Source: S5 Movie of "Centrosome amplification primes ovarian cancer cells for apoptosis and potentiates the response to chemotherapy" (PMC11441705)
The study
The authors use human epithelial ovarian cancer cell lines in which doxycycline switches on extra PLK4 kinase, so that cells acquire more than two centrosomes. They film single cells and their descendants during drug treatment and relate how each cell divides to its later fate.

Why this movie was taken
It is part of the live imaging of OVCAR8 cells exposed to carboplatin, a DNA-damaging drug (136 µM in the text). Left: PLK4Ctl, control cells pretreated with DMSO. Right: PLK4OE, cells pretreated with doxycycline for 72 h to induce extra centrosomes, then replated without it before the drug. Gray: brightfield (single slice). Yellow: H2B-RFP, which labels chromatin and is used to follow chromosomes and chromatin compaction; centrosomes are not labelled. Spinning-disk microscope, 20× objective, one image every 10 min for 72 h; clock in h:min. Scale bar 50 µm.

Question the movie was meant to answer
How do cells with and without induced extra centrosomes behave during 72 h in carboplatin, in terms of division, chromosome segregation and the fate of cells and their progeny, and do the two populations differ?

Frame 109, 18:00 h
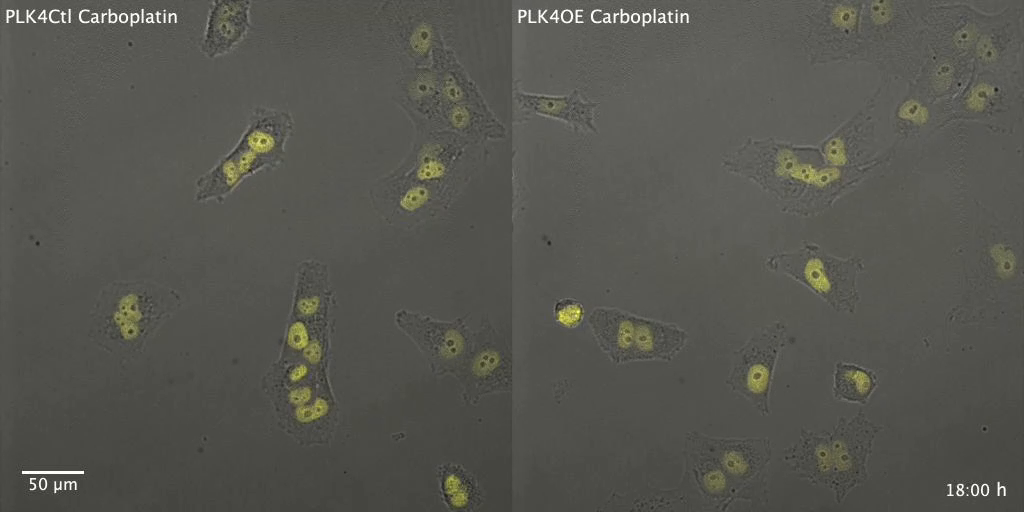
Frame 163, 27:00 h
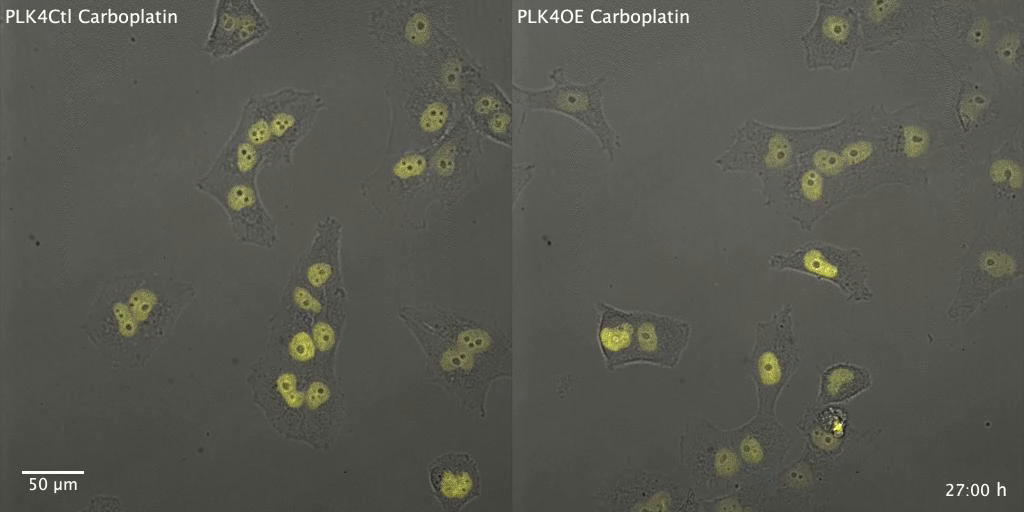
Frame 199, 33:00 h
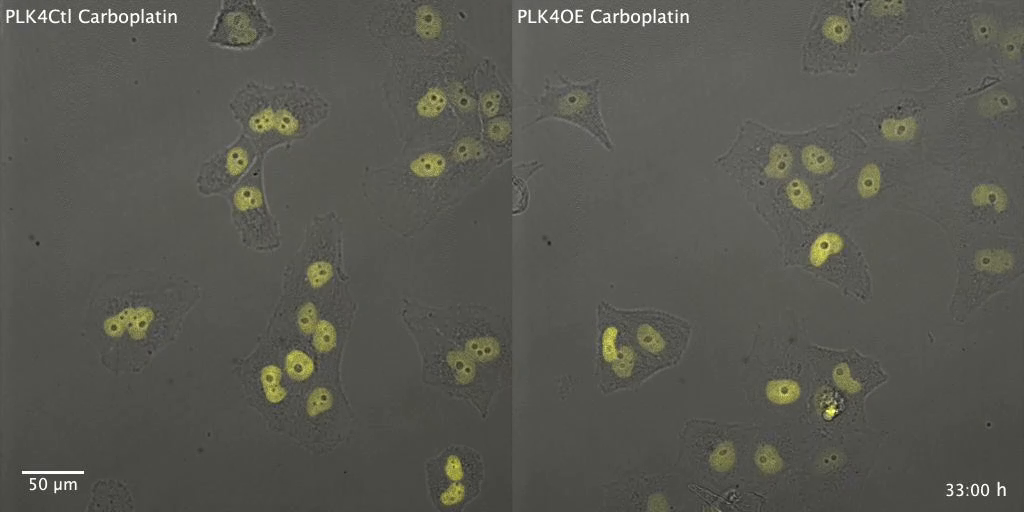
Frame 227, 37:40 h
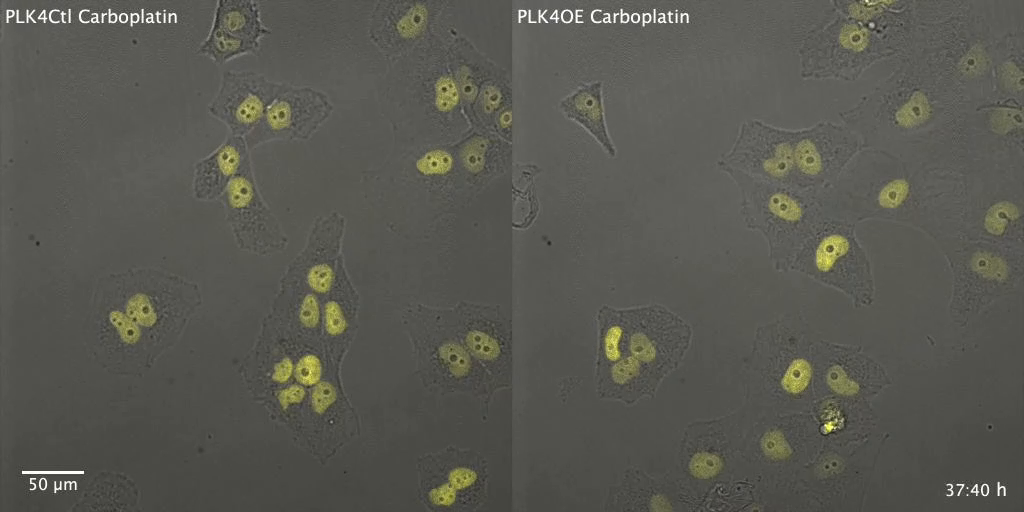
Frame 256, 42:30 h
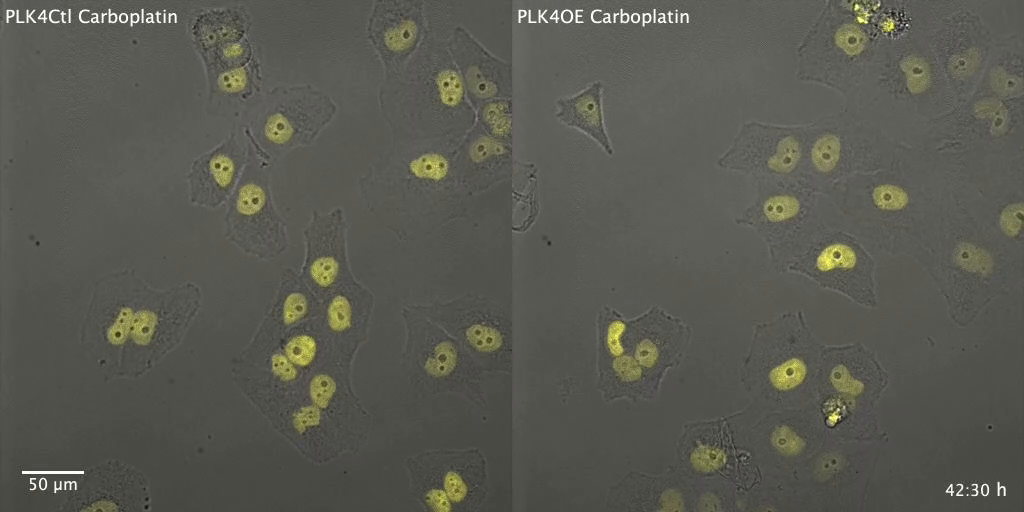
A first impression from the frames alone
Within one control cluster, the time of the last division seems to separate survivors from dying progeny. Followed by eye, the two column cells that divide at about 16-18 h give four daughters. Their nuclei stay smooth, enlarge, never re-enter mitosis, and appear to be the four smooth nuclei still present at 72 h. The notched cell and the bright round cell do not divide in that window. They divide at 37 h and 52 h and give four ragged nuclei. Three of these apparently die (63:20, 66:00, 70:00) and the fourth stays dim and misshapen. All share the same field, drug and contacts. One reading is that early dividers then arrest stably, while cells that hold damage through a long interphase and leak into mitosis pass on lethal segregation errors. This suggests that premature checkpoint escape, rather than dose alone, sets fate in cells without induced extra centrosomes. Lineage assignment in the crowded column is probable, not proven, and later observation time differs between groups.

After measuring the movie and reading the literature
Late divisions under carboplatin produce the dying daughters
In one cluster of drug-treated ovarian cancer cells, all four daughters of two cells that divided at about 17 hours survived, while three of four daughters of two cells that divided at 37 and 52 hours died, a pattern the source paper already plots for its whole data set.

The tests that would settle cause could not be run: this movie has no cell-cycle or damage reporter, no block of late mitosis, and one carboplatin field. What follows is a timing pattern in very few founders.

The observation is real. The control column begins as two close pairs of cells, each probably a sister pair. The upper pair divides cleanly at 16:20 and 17:40. The lower pair, one notched nucleus and one bright round nucleus, divides at 37:00 and about 52:00. All four daughters of the upper pair keep smooth nuclei, do not divide again, and are intact at 72 h; one doubled its projected nuclear area. All four daughters of the lower pair have ragged nuclei. Three of the four die, at 63:20, 65:40 and about 69:50; the fourth stays dim and misshapen.

The rest of the control field mostly agrees. A pair dividing at about 46 and 47.5 h leaves four ragged daughters; one dies and another is condensing at the end. Nine of nine followed nuclei outside the column whose last division was before about 21 h are intact, though pale cells at the top could not be assigned. Longer observation of early daughters cannot explain this, because it gives them more time to die.

Several results go against the interpretation. The two late dividers are apparently sisters, so founder and division time cannot be separated here; sisters share fate about 80% of the time after cisplatin. The 37 h mitosis was no longer than the early ones; only the 52 h mitosis was slow with trailing chromatin. Early division does not guarantee stable arrest: a control cell born near 6:30 re-entered mitosis near 63:40 and slipped, and early daughters in the PLK4OE half re-entered near 60 h. Premature checkpoint escape was not measured.

The best explanation is the authors' own. Cells past much of S phase when carboplatin arrives divide soon and safely. Cells in G1 replicate damaged DNA, are held in S/G2, enter mitosis late and mis-segregate, and their progeny die. For these four cells the starting phase and the cause of death are inferred.

The paper reports this. High mis-segregation occurs mainly after 24 h, control death occurs mainly in the progeny of those mitoses, and delayed entry belongs to cells in G1 at onset. Figure 2A plots it cell by cell, with timing and phase in Figures 2G-J and S3D. S2 Fig was not opened. Lung cancer work also ties fate to phase at exposure. The untreated movie lacks the late deaths; the combined-drug movie has one compatible case. The cluster illustrates a published result.

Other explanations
1. Founder or sister effect: the two late dividers appear to be one sister pair, so lineage and division time are fully confounded in this cluster (2 founder pairs). For; sisters share fate about 80% of the time after cisplatin (PMC6299096). Against as sole cause: the same timing link appears in other founders in the field and in Fig 2A. About 15% as main cause here; probably a contributor.
2. Time-at-risk bias: early daughters were watched for about 55 h, late ones about 20-35 h. This works against the finding, since early daughters had longer to die. Less than 3%.
3. Mis-assignment in the crowded column: ragged and smooth groups stay distinct in shape. Less than 5%, but tracking was by one observer and by eye.
4. Chance: cannot be excluded from this cluster alone; Fig 2A makes it unlikely.
5. Phototoxicity: the untreated movie keeps dividing. Unlikely; light exposure assumed equal.

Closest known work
Nearest: PMC11441705 (source, opened): same line, drug, time link and mechanism, with 142 control divisions (Fig 2F). Left as new: only the description of this one cluster, and the note that its late dividers are apparent sisters; no new biology.
PMC8169122 (opened, passages): cisplatin pulse in lung adenocarcinoma with FUCCI. Phase at exposure sets fate; late S or G2 cells complete one division then arrest long in S/G2; G1 cells rarely divide. Differs in drug, pulse, and fate of G1 cells.
PMC6299096 (opened, passages): colon cancer cells under cisplatin. Sisters share fate about 80% of the time, not due to proximity, and a geminin reporter ruled out a link between phase and death. Supports the lineage rival and partly disagrees on phase.
PMC5029634 (abstract opening only): cisplatin fates include interphase death, checkpoint arrest and checkpoint slippage.

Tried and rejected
- Threshold segmentation merged touching nuclei, so lineages were followed by eye and only isolated nuclei measured.
- H2B brightness as DNA content was dropped: overlay scaling, and protein accumulation in arrested cells.
- No statistical test on the field tally: daughters are not independent, categories were made by eye, and some cells could not be assigned.
- 'Late mitoses are longer' was dropped as a general claim: true for L1, not for L2.
- The PLK4OE half was viewed for the same rule: daughters of an early division (about 12:20) re-enter mitosis at about 59 h and 62 h and end multinucleate or misshapen, which goes against stable arrest.

